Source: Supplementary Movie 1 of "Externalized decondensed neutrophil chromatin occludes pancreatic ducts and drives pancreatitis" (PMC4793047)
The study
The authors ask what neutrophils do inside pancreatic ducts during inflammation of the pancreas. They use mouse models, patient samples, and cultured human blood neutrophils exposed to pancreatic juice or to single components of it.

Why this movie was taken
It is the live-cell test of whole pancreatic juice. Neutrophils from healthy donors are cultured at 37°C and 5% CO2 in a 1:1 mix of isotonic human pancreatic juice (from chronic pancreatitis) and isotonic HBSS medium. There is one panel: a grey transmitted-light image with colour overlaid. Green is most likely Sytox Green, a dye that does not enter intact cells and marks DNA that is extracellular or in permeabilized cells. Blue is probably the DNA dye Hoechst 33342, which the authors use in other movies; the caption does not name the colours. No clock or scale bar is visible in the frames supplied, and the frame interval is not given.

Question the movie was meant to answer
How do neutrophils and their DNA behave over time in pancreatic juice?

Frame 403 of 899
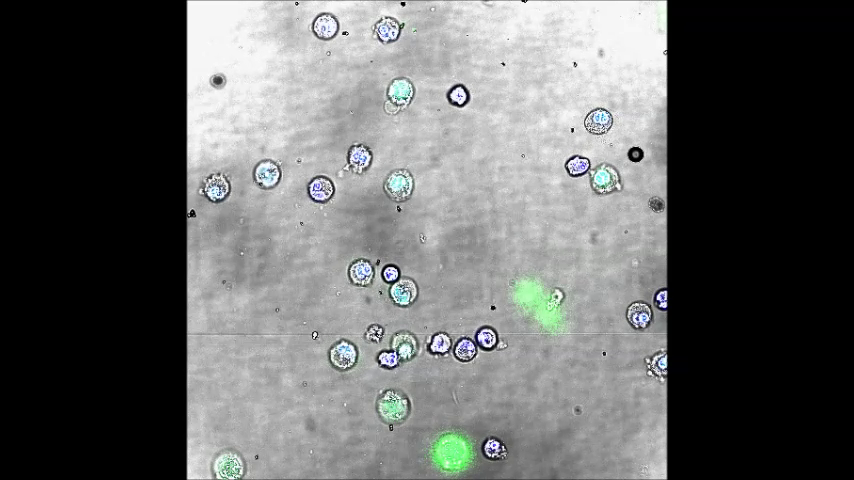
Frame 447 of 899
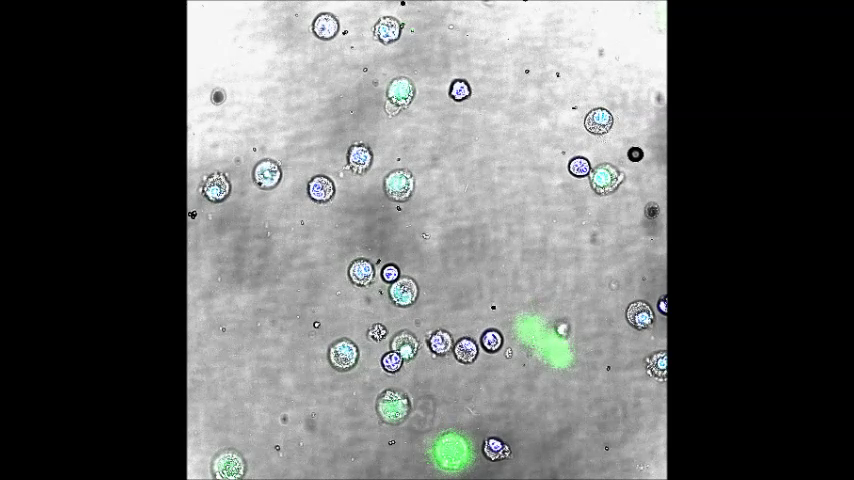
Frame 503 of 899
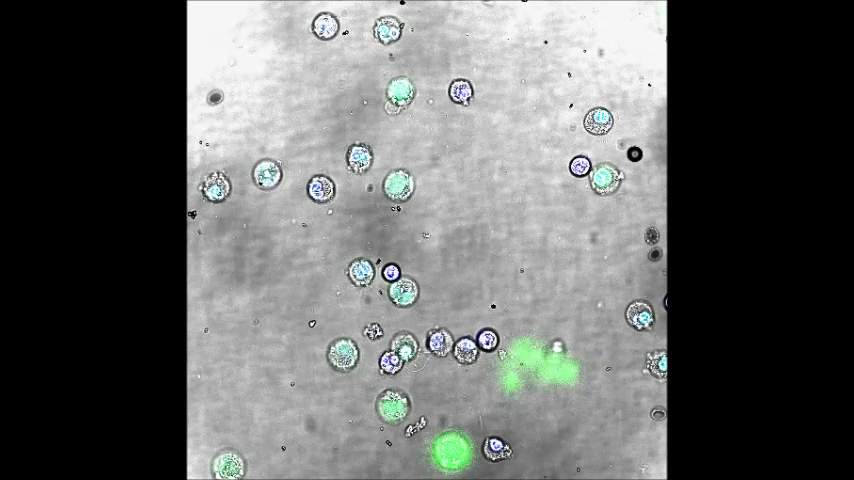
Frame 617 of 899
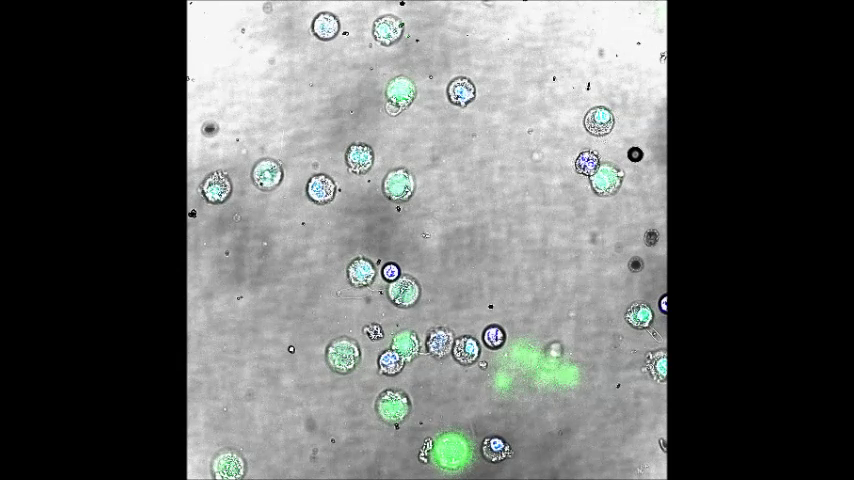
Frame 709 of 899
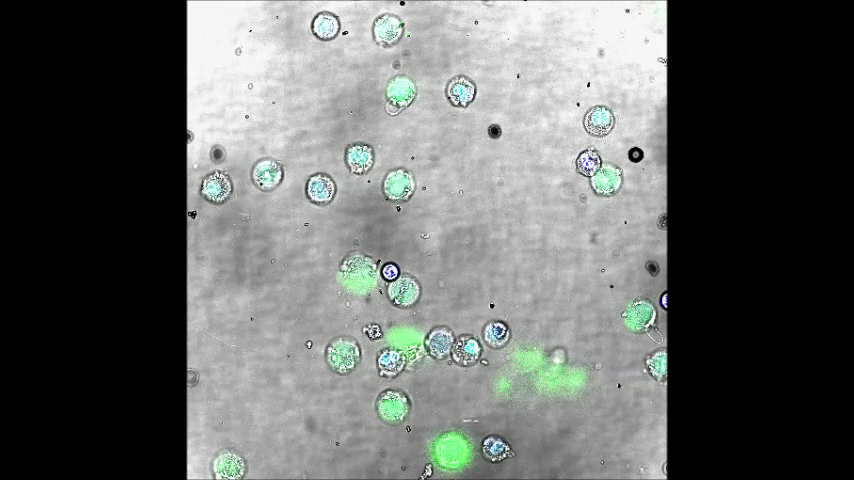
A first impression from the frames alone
Order of chromatin collapse and leakage may predict which cells expel DNA. Seen: three releasing cells first admit Sytox Green while their DNA is a compact ball. They hold that state for a long time, then the ball swells until it fills the cell. In the tube-bearing cell the swelling takes only about 25 frames (617 to 641), after more than 200 frames of compact, leaky nucleus. The lower-group cell swells between 589 and 615 and is open by about 641. The corner and bottom cells went diffuse before they admitted dye and still hold their DNA at frame 897. Inference: there may be two death routes, early loosening with retention and a long condensed plateau followed by switch-like swelling and expulsion. This would not fit a single progressive NET sequence. Against it, the central cell and the middle chain cell also lose a compact ball without expelling DNA by the end, and the numbers are small.

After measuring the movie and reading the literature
Nuclear compactness gave no sign of DNA release
In one film of neutrophils in pancreatic juice, 4 of 22 followed cells burst and released their DNA by the end, and how compact the nucleus was when dye leaked in did not tell those four from the rest, although four cells are too few to exclude a moderate link.

The test that would settle this needs a membrane or lamin marker and many more releasing cells, and neither exists here. Within one film of neutrophils dying in pancreatic juice, 4 of 22 usable cells opened by the end. The first reader proposed two routes: DNA that loosens before leakage is kept, while a compact leaky nucleus holds and then bursts.

Part of what was described is there. The tube-bearing cell takes up Sytox at about frame 421, stays compact for some 200 frames, then spreads fast, mostly at 667-767. The lower-group cell spreads quickly at 580-667. The corner and bottom cells look diffuse at dye entry and stay closed. The right-hand pair cell does not fit: it spreads steadily and opens only at 877-885. A fourth releaser, the central-left cell, was left out; it leaked with a lobed nucleus and opened at about 661.

As a rule this is not supported. Of the 18 closed cells, 11 also had a compact or lobed nucleus at dye entry by eye. Signal concentration and nuclear radius at entry and up to 100 frames later do not separate 4 from 18 (p = 0.30-0.97; 0.42-0.96 without the poorly measurable lower-group cell). What leans the other way: both clearly diffuse cells kept their DNA, the most favourable classing gives 4 of 15 against 0 of 7 (p = 0.26), three of four releasers had the largest rise in spread, and power is only about 0.35 for a one-SD difference. So a moderate link is not excluded, and 'closed' means only 'not yet'.

The simplest reading is one unsynchronised course of leak, spread and, in some, opening. Spread alone does not set the moment: it was 0.30-0.47 shortly before opening in the four, while 11 of 18 closed cells ended above 0.36 and 5 above 0.47 (3 of the 13 with little surrounding green). That the cell boundary decides is inference and untested; overlay clipping limits detail.

Movie 3 shows one compact leaky cell expanding from about 280 to 1558 pixels beside another that stays small. The other three movies cannot test the idea.

The source paper reports decondensation and rapid extrusion, with stills of this film in Supplementary Fig. 9A but no per-cell order; Supplementary Fig. 8 has only bulk curves and fixed-cell areas. Leak before release is known for ionomycin, and swelling, delay and rupture for PMA. What remains is a new setting for known behaviour.

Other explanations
1. Two death routes (early loosening with retention; compact plateau, then switch). For: CO and BO (2 of 2 clearly diffuse) retain; TB and LG plateau then burst; 4/15 vs 0/7 under the most favourable classing. Against: RP has no switch, CL had a lobed nucleus, 11 compact/lobed-entry cells stay closed, all p = 0.26 or higher. With 4 releasers it is not refuted. Probability about 0.15.
2. Lytic necrosis in most cells, NET-like release in a few, not told apart by nuclear shape. For: 18 of 22 stay closed; PMC5423591 says necrotic cells keep DNA; fast rise in 3 of 4 releasers. Against: chromatin spreads in closed cells too, and RP opened only at about 877-885, so observation is cut short. About 0.2.
3. Display artefact (clipping, refractile ball, focus). For: checks. Against: lobes stay visible and DNA clearly passes the cell edge. As whole explanation about 0.05.

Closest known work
Nearest: PMC5423591 (opened, passages). Ionomycin makes membranes porous and nuclei dye-positive within 15 min, DNA leaks later; with PMA nuclear swelling comes first; necrotic/apoptotic cells keep DNA. Same: leak precedes release. Left as new: only the juice setting and the per-cell comparison (4 vs 18).
PMC6138659 (opened, passages): 139 PMA cells; lobulated nucleus, expansion within minutes to the membrane, delay, rupture; smaller cells rupture faster. Same: swelling, delay, burst. Differs: stimulus; the leaky stage is not described in the passages read.
PMC5145884 (opened, passages): bicarbonate/alkaline pH promotes NETs with live imaging; no ordering in passages read.
PMC10418979, PMC6817590, PMC11384698: abstract openings only. PMC7132277: unavailable, not used.

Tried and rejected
Thresholded A80 at entry misses dim diffuse nuclei; repeated without threshold on averaged frames and without LG, same negative. Green cloud beside T2 from about 821 enters from above the frame, not its release. Earlier wording that compactness 'does not predict' release was narrowed to 'no sign' after the power check. Checks gave no output.

